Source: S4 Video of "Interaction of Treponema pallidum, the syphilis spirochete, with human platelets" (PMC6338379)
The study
The authors mix live Treponema pallidum subsp. pallidum (the syphilis spirochete, extracted from infected rabbit testes) with fresh platelets from healthy human donors, and use darkfield video microscopy and flow cytometry to ask whether and how the two associate.

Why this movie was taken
It belongs to a set of high-resolution live recordings used to describe the behaviour of viable treponemes near activated platelets. Unstained darkfield, greyscale, 1000x oil: there is no fluorescent marker, and brightness is scattered light. Treponemes are thin helical cells. According to the paper, activated platelets are either spheroid with extended pseudopods or spread, with an enlarged, very thin area; some platelets adhere to the glass. Platelets also release microparticles, which scatter light. The file is probably several clips joined together, so the field and magnification may change. A scale bar labelled 10.04 µm appears in the last frame and may not apply to other clips. No clock is seen in the first or last frame; frame interval and co-incubation time for these clips are not stated.

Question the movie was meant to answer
Where treponemes and platelets are close together, is there contact, which parts of each are involved, and how do the treponemes move?

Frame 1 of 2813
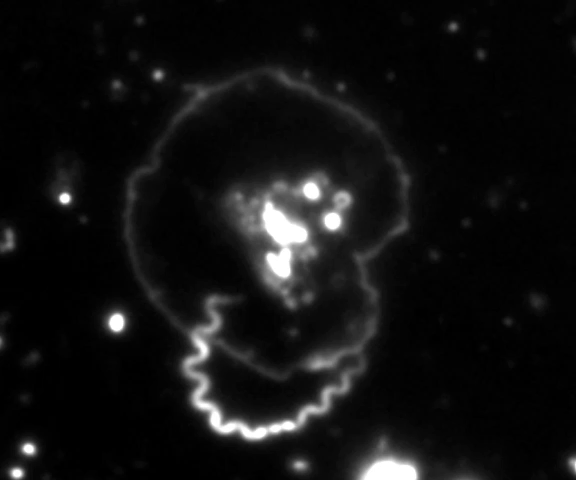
A human platelet has activated and spread on the glass, flattening into a very thin sheet, and a single *Treponema pallidum* cell is looped beside it. In platelets generally, spreading is driven by actin pushing the membrane outward while integrins hold it to the surface. Here the sheet scatters so little light that mainly its irregular margin shows, while the strongly scattering centre probably holds the gathered granules and remaining thick cell body. Small particles around it may include platelet microparticles.

The treponeme's regular coils are intact. In spirochetes, flagella lie in the periplasm, between the inner and outer membranes, and their rotation turns and bends the whole cell without any external propeller. From other work, *T. pallidum* surface proteins bind host matrix proteins such as fibronectin, and these could bridge it to a platelet, but nothing here identifies a linker.

At this moment one end of the treponeme crosses the platelet margin and lies over or under the sheet, and the other reaches the margin on the opposite side of the loop, while the middle bows away, clear of the platelet. That suggests attachment near the ends, but a projected image cannot separate contact from overlap. The test is whether those ends stay put while the free body keeps undulating.

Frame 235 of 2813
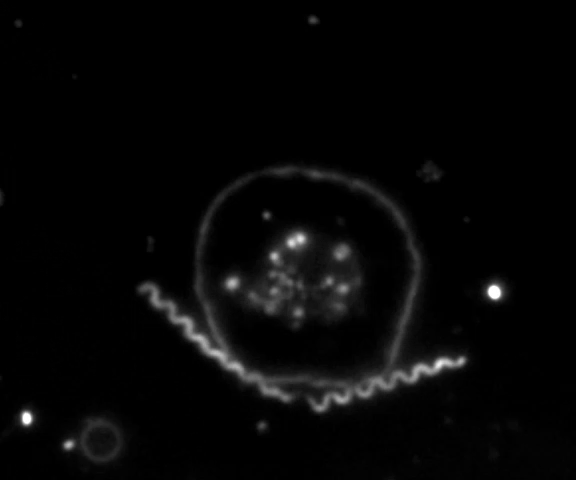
The treponeme in the first field is held unevenly. One end keeps crossing the platelet margin at nearly the same place while its tip flexes over or under the sheet. The other end moves back and forth along the opposite margin: it briefly pokes past the edge, and later it repeatedly meets a more strongly scattering stretch, swings outward beyond it and returns. My earlier suggestion of attachment near both ends is therefore supported mainly at the first; the second touches, slides or lets go and rebinds. The coils change while the platelet stays put, consistent with periplasmic flagella bending a partly anchored cell.

The clip then switches to another platelet, so its smoother outline and scattered central granules are not a later stage of the first. Here treponemal coils follow the margin and both outer ends project clear, suggesting contact along the body. The gap between coils leaves one cell dipping out of focus or two cells possible. The platelet edge is flattened beside them, perhaps by adhesion, but one frame cannot show that.

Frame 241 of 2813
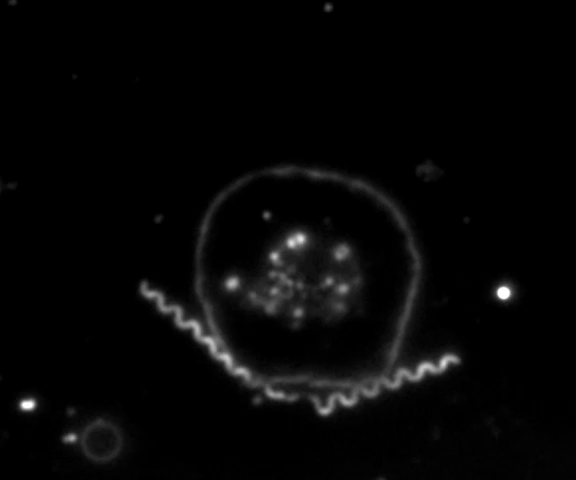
The treponeme keeps turning or flexing in place along the platelet margin over these few frames. Its coil crests change position and the outer tip on one side goes from a sideways hook to pointing outward, while the opposite tip draws in by less than about one coil. The overall path along the margin barely changes. Rotation of a helix by its periplasmic flagella would shift the crests this way without carrying the cell forward, but this interval is too short to give a wave direction.

The platelet's outline and central granules hold still while nearby free particles shift, as expected of a spread cell stuck to the glass with its granules held inside. Its margin does not visibly yield to the moving coils, so contact may be loose, or the edge may be too firmly held to be pulled. The gap between the coiled stretches persists, leaving one cell or two unresolved.

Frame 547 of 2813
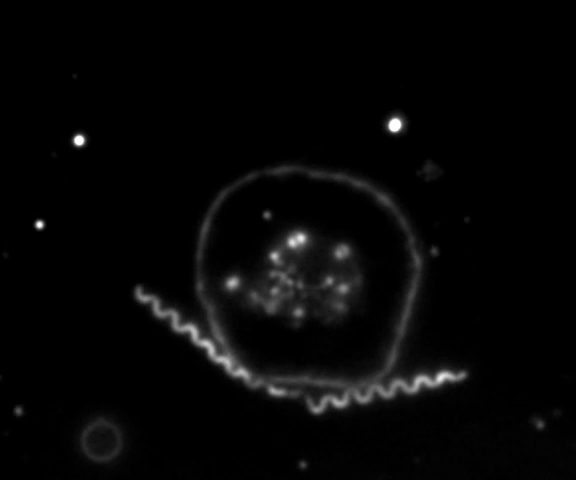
The treponeme is bending repeatedly about a stretch held at the platelet margin. The coils near one corner of the platelet act as a hinge. When the inner end of that coiled arm swings away from the platelet, the arm straightens; when it returns, the arm curves round the edge and its tip lifts. These two postures alternate at least a dozen times with no net travel, while the other arm keeps its path along the margin apart from shifting crests and tip, and the short stretch between the arms also swings on and off the edge. Periplasmic flagella probably drive this, with adhesion preventing forward swimming, though a cell lodged against the edge could look similar.

The gap I called persistent in fact narrows and reopens, and a faint, thin thread crosses it again and again. That favours one continuous cell whose middle leaves focus or loses its coils, perhaps even a late-dividing pair; two neighbours remain possible.

The platelet outline and granules stay essentially fixed as free particles drift past, and the margin keeps the same line whether the arm is near or away. The platelet is therefore firmly spread, is not visibly tugged, and shows no clear engulfing response.

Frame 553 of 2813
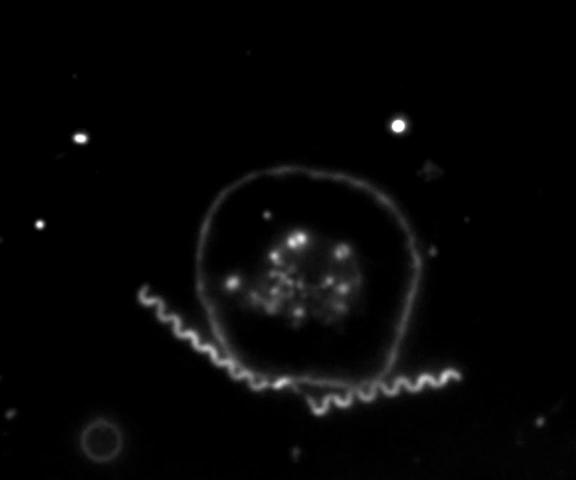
The treponeme keeps turning in place, and its middle has swung back against the platelet, as it did repeatedly before. The strongly scattering stretch between the two coiled arms lay just off the margin. It now meets the edge, and a faint, nearly straight thread runs obliquely from there to the inner end of the other arm. The swing is quick. The outer tips change their hooks and crests shift by only a fraction of a coil, so there is still no net travel, as expected if flagellar rotation is working against adhesion or drag.

The recurring thread strengthens the case for continuity over two unrelated neighbours. The arms are also similar in length, so the thin link sits near the middle; that would suit a late-dividing pair, although one long cell with an uncoiled or defocused middle would look alike.

The platelet edge does not bend where the middle meets it and its granules stay put, so each of these contacts may be only passing touch or overlap.

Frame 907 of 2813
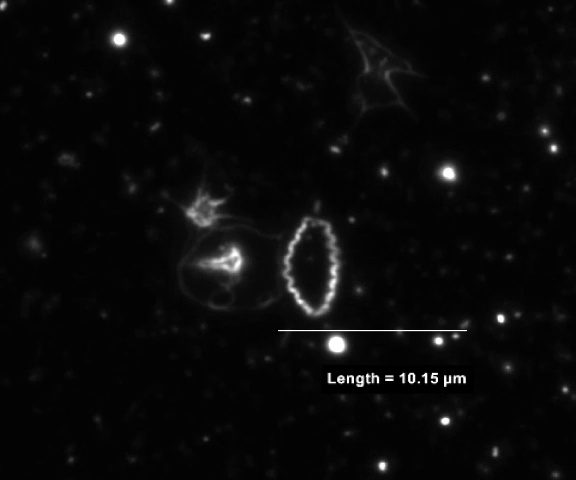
A different field now shows a treponeme closed into a ring beside another spread platelet, so this is not the earlier cell curling up. By this clip's scale bar the ring is about 5 µm long and traces roughly 13 µm, within the known length of one *T. pallidum* cell. A single cell bent until its ends meet or overlap fits, although no free tip is clear and two joined cells remain possible.

The ring keeps its place while switching between two postures: pointed at one end and blunt at the other, then the reverse, more than once, as its coil crests shift. Flagellar rotation against a closed, held body would probably produce this bending without travel. One flank lies along the platelet's faint margin, suggesting contact along the body, though overlap is possible.

The platelet's thin sheet and dense centre stay put, as does a smaller neighbour bearing pseudopods, while free particles drift. The platelets thus seem adherent and show no visible response to the bending.

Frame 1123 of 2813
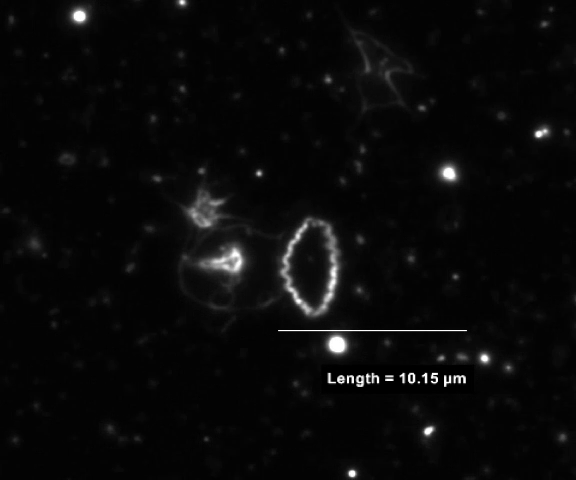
The treponeme is still working its closed body without going anywhere, and it keeps switching between the same postures. The end of the ring nearest the scale bar goes from pointed to a slanted edge with a sharp outer corner and back, many times over the interval, while the opposite end narrows and broadens in turn. The ring never visibly opens, so the ends probably stay overlapped or joined, though their location remains unclear. Rings with joined ends are also common in treponemes freshly taken from rabbit tissue (PMC6020297), so this cell may have closed before it met the platelet.

Stretches of the body alternate between zigzag and nearly straight, beaded outlines. *T. pallidum* has flat-wave stretches (PMC6020297); such a body, rolled by its periplasmic flagella, would look this way seen face-on then edge-on, although focus could contribute.

The near flank stays along the platelet, where the faint margin runs up to it above and below. That persistence favours contact over chance overlap, but adhesion to glass could also hold the ring. The platelets' outlines and dense centre remain unchanged.

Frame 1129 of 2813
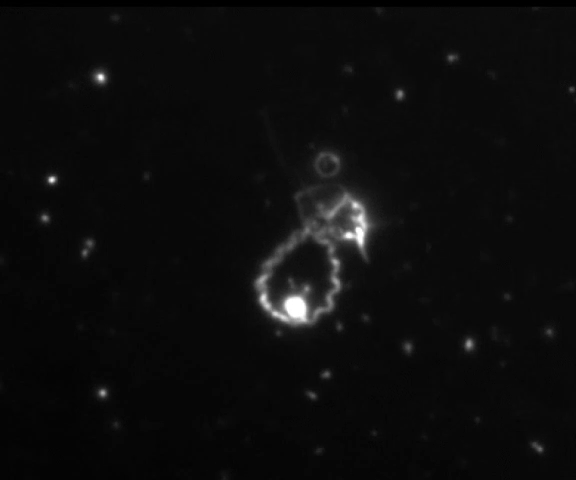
The movie moves to a fourth pairing, in which a treponeme loops away from an activated platelet and both arms run to it, so contact near the cell's ends is again plausible. This platelet is only partly flattened. A thin, angular sheet adjoins a strongly scattering ridge, probably folded or thicker cell body, that ends in a pointed projection resembling a pseudopod.

The loop quickly changes from rounded to teardrop-shaped as its arms converge beneath the sheet. One arm passes from clear zigzag to a straighter, blurred outline, while the other shifts from the dense ridge toward its partner. Flagella rolling and bending a body restrained near the platelet would explain this, but the tips are lost against the platelet, leaving firm binding or sliding overlap possible.

The platelet does not visibly deform. A compact particle beside the loop's far side also stays put while free particles drift; it may stick to the treponeme or the glass, and its identity is unknown.

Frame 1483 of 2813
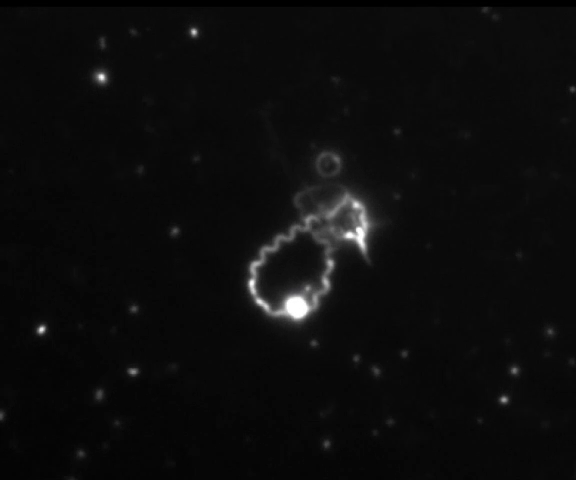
The treponeme keeps rolling and bending with both ends at the platelet, and its two arms tend to move together between two arrangements. In one, the first arm crosses low at the thin sheet, heading for the dense ridge, and the second runs to the ridge's base. In the other, the first arm enters up to about one coil higher, where its hooked tip often shows within the sheet's outline, and the second swings inward to meet it. The switch recurs many times in both directions. Neither contact is therefore a fixed point; tethers with play, sliding, or brief release and rebinding would fit, and dipping out of focus may hide part of it.

The free loop shifts back and forth across the compact particle, lying beyond it at some moments and over or under it at others. The particle never follows, so of the two options I left open, sticking to the glass is now likelier than sticking to the treponeme.

The dense ridge and pointed projection hold still. The sheet's outer corner looks rounder by the end, perhaps from slight membrane yielding or a focus change; the platelet shows no clear engulfing response.

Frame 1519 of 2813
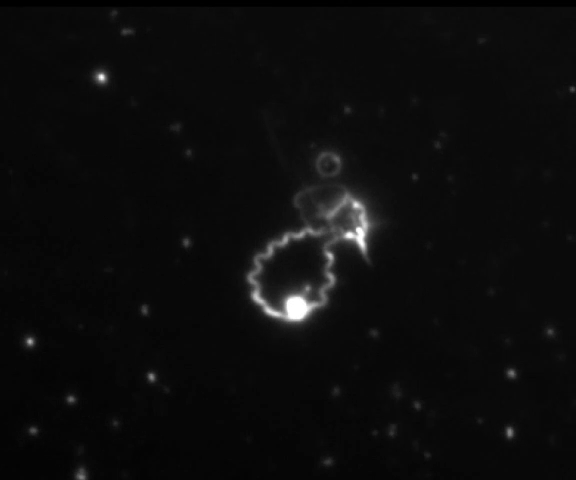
The treponeme goes on switching the way its arms meet the platelet, while the loop stays in place. The second arm leans against its partner, runs out to the base of the dense ridge and returns, more than once in this short interval, ending at the ridge. Its return to the same two places favours repeated touching or sliding over permanent release, though the arm could also be dipping in and out of focus.

When the second arm goes out, the first drops, crossing the sheet's edge less than about one coil from its other position; when the second comes in, the first rises and its hooked tip shows over or under the sheet. Its contact is thus a tether with some play at most. Once, this flank briefly loses its zigzag and regains it, as expected if periplasmic flagella are rolling a flat-wave body, although focus may contribute.

The platelet's ridge and pointed projection do not follow these movements, so any pull is too weak to deform them visibly.

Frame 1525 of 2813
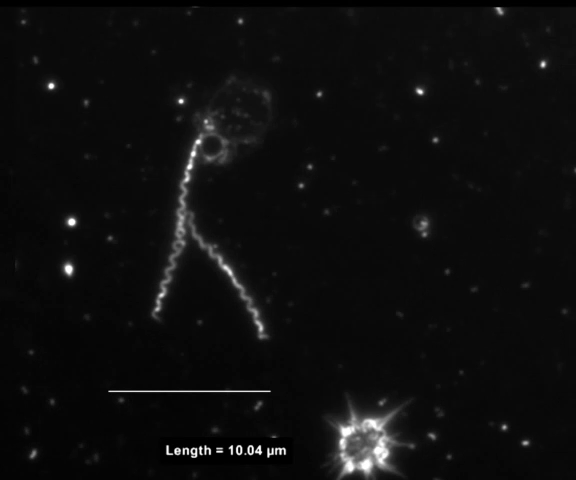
The movie moves to a fifth pairing, where at least two treponemes probably share one contact site at a spread platelet. By this clip's scale bar, the coiled path from the platelet to one free tip is about 11 µm and the branch adds roughly 9 µm. That is too much for one typical *T. pallidum* cell, and dividing end to end would not produce a fork. Just below the fork the coils form small closed loops, as expected where two waves overlap out of phase, so the cells are probably entwined or lying together. Which arm belongs to which cell is unclear.

Only one end of this chain reaches the platelet, beside a ring-shaped body, perhaps a vesicle or bleb, and a few strongly scattering granules. That suggests tip attachment, with the second cell held through its neighbour.

The platelet is thin with scattered granules, while a nearby spheroid one bears radiating pseudopods, so two activation forms coexist. Motion cannot be judged yet.

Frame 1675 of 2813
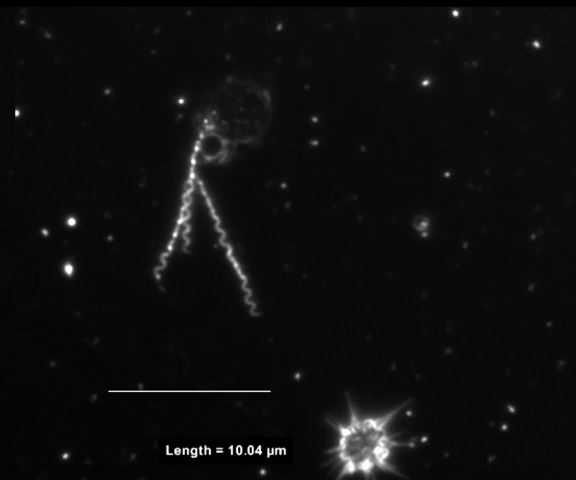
One treponeme appears to be sliding along another toward the platelet. The fork barely moves at first, then climbs steadily, so the stem between it and the platelet shortens from about 5 to 2.7 µm while both lower tips are drawn up. A third free tip, earlier buried in the overlapping coils, now hangs clear between the arms and has hardly moved.

The lengths favour one arrangement: a platelet-held cell of about 7 µm ends at that third tip, and the two arms form a second, folded body of roughly 16 µm, perhaps a late-dividing pair. Both lengths stay nearly constant. My earlier 11 µm path therefore probably joined parts of two cells, although more cells remain possible.

Coil loops in the overlap open and close as the bodies roll, so flagellar rotation against a neighbour's coils could drive the climb. The stem stays at the granule-rich edge beside the ring, supporting tip attachment, while the platelet shows no clear response.

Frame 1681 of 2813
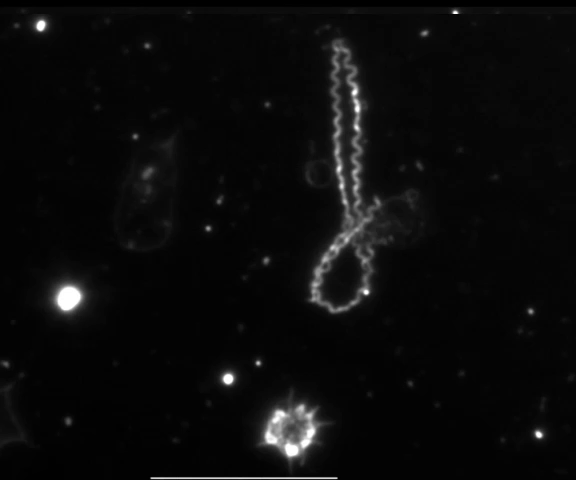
The movie moves to a sixth pairing, where several treponemes probably converge at one margin of a thin, spread platelet. A long hairpin extends away on one side and a closed loop on the other; their bases cross at the platelet edge, and one coiled tip lies over or under the sheet. If the scale bar is again about 10 µm, the visible paths total roughly 35 µm, too much for one typical *T. pallidum* cell. The loop's outer flank forms a ladder of closed coils, as two bodies lying together would, and a short spur where it ends is probably a cell tip. The hairpin's far end could be one folded body or two meeting tips.

This arrangement suggests a shared attachment site, with some cells perhaps held by neighbours. A strongly scattering particle touches the loop, but whether it is attached is unknown. Spheroid and spread platelets again coexist. These few frames are too brief to judge movement or firm adhesion.

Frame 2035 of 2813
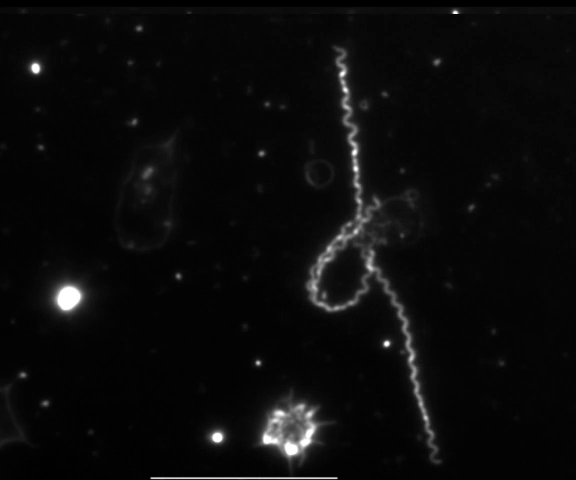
One treponeme has travelled almost its whole length past the platelet and then stalled with its trailing end at the shared contact site. One arm of the apparent hairpin shortens from its outer tip while a new tip emerges beside the loop and advances; over one stretch both tips move about 3.5 µm, and the path between them stays near 12.5 µm. This is therefore one cell sliding lengthwise, and the hairpin was two cells whose tips met, not a folded body.

Its advance comes in spurts with short pauses. It carries on for a further 2 µm or so after the trailing tip disappears into the platelet-side tangle, then nearly stops while the free body keeps undulating. Periplasmic flagella probably supplied the thrust, perhaps with grip from neighbouring coils. An adhesive trailing end would explain the stall, although snagging, reversal or loss of thrust could too.

The other arm and loop keep their places, as does the platelet, so sliding and retention coexist here. The strongly scattering particle leaves the loop; the same or a similar one later meets it elsewhere and drifts off, arguing against firm attachment.

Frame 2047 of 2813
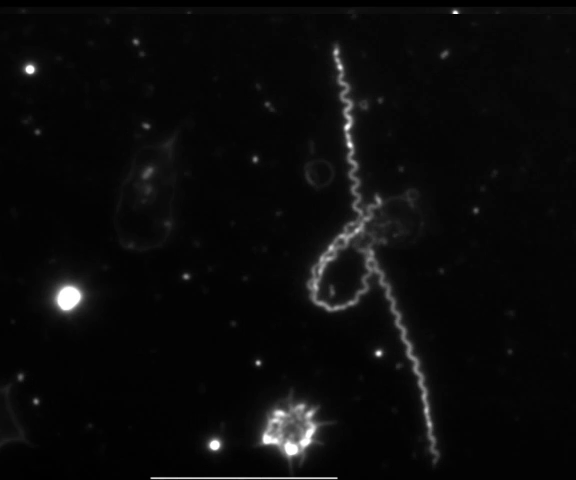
The treponeme that slid past the platelet remains stalled but still active, so the earlier halt does not look like a loss of motility. Its free tip changes from a sideways hook to a more compact end while shifting only about 0.2 µm, and the arm swings slightly, by less than a coil's width. The opposite arm also stays in place as its hooked tip straightens and its zigzag and beaded stretches change position. Both patterns fit flat-wave bodies rolling under periplasmic flagella without forward travel. Adhesion near the platelet or snagging among neighbours could oppose the thrust.

Where the stalled cell crosses the loop, the coils open into a small closed ring, so the bodies are shifting phase rather than locked together. A short, faint body inside the loop alternates between compact and elongated outlines as it drifts, so it is probably a loose particle tumbling and not a treponemal tip. The platelet shows no visible response.

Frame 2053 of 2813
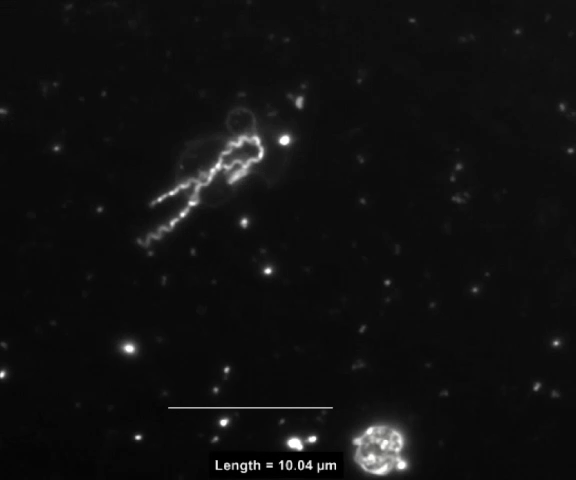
The movie moves to a seventh pairing, where treponemal bodies lie across a spread platelet rather than meeting it only at its edge. The platelet is so thin that little more than a faint margin shows, with a ring-shaped body, perhaps a vesicle or bleb, beside it. The treponemes form a folded loop at that side, and two free arms project beyond the opposite margin, suggesting contact along the body, although they could simply pass over or under the sheet.

By this clip's scale bar, the path from the longer arm's tip around the loop is about 14 µm, and the other arm adds at least 3 µm. Two cells lying together along the shared stretch are therefore likely, though a folded, late-dividing pair is possible. The thick, strongly scattering stub inside the fold may be overlapping coils or platelet material.

A spheroid platelet nearby shows that the two activated forms coexist again. Movement cannot yet be judged, and the previous treponemes' fate remains unknown.

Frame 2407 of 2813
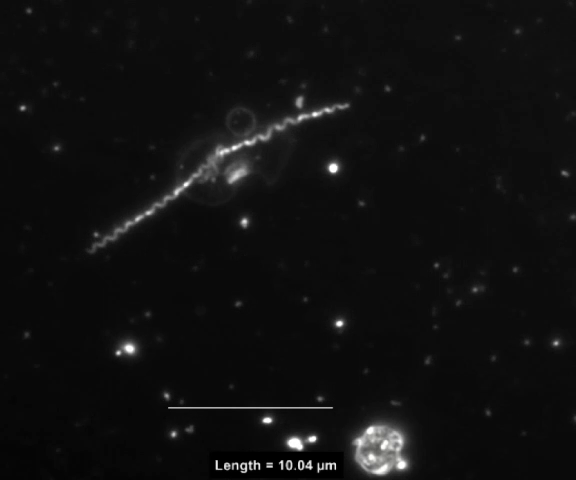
Two treponemes draw apart lengthwise across the platelet, in opposite directions. The folded loop opens early, and a free tip appears on the side of the ring-shaped body while both arms opposite still end freely. Three single-width ends at once cannot belong to one end-to-end chain, so two cells now fit better than a late-dividing pair. One of the two arms then shortens from more than 5 µm to a stub as the new arm lengthens, and the path between those two tips stays near 10 µm. That is one cell sliding along its own length, as periplasmic flagella would drive it, while its neighbour extends the other way.

Soon after the first third of the interval the stub has drawn into the line. The tip-to-tip path reaches about 20 µm, as two 10 µm cells lying nearly end to end would; it holds roughly there, then shortens to about 18.5 µm as coils bunch up again over the platelet.

The strongly scattering stub inside the original fold stays behind, so it is probably the platelet's granule-rich centre rather than treponemal coils. The thin sheet and ring-shaped body also hold still. The cells' overlap stays over the sheet, which suggests contact there, but they may hold mainly each other.

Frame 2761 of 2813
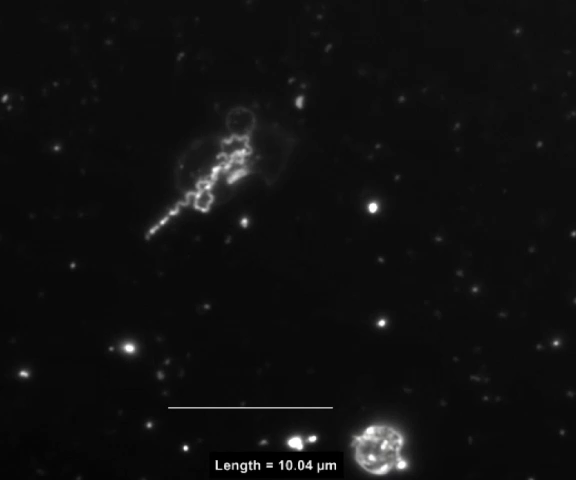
The treponemes slide back over the platelet instead of leaving it, so the earlier separation was reversible. The cell that had extended past the ring-shaped body reverses: its hidden end re-emerges on the opposite side and lengthens to a straight arm of about 10 µm as its far tip draws back onto the sheet, with its whole length again near 10 µm. Meanwhile the second cell's outer arm, about 9 µm at first, shortens until its tip reaches the platelet, while a loop of about 11 µm grows over the sheet; this cell is sliding in and curling. The straight arm and loop then last while the arm swings slightly. Late on, the loop collapses into bunched coils and the arm is drawn in, from about 10 to 4 µm outside the bunch.

Going back without turning round suggests that the first cell's flagellar drive reversed, although pull from its neighbour or elastic recoil could help. Two cells explain the arm and the loop without a shared joint between them.

The overlap keeps returning to the sheet beside the granule-rich centre, which favours platelet contact with much slack over one fixed attachment. The platelet's centre, sheet and ring-shaped body hold still, showing no engulfing response.

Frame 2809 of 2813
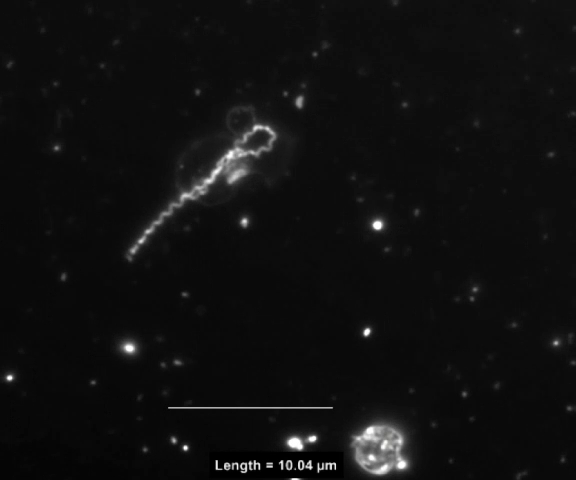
The treponemes unfold partway again, paying slack out of the bunched coils while staying over the platelet. The free arm gains little at first, then its tip advances late to about 1.6 µm beyond its starting place. The small coil loop at the arm's base flattens, reopens, then closes into the line, while the loop over the sheet moves about 1.5 µm toward the far margin. Extension both ways suggests two overlapping cells starting to slide apart again, each driven by its own flagella, although simple straightening of folded bodies could add to it.

For part of the interval one limb of the loop ends freely near the ring-shaped body before it closes against the thick stretch between loop and arm. That end is clear and in focus, so it is probably a cell tip and adds to the evidence for two cells.

The coils redistribute along the sheet as this happens, so sliding or loose contact fits better than one fixed attachment. The platelet again shows no visible response, and the movie ends without release.

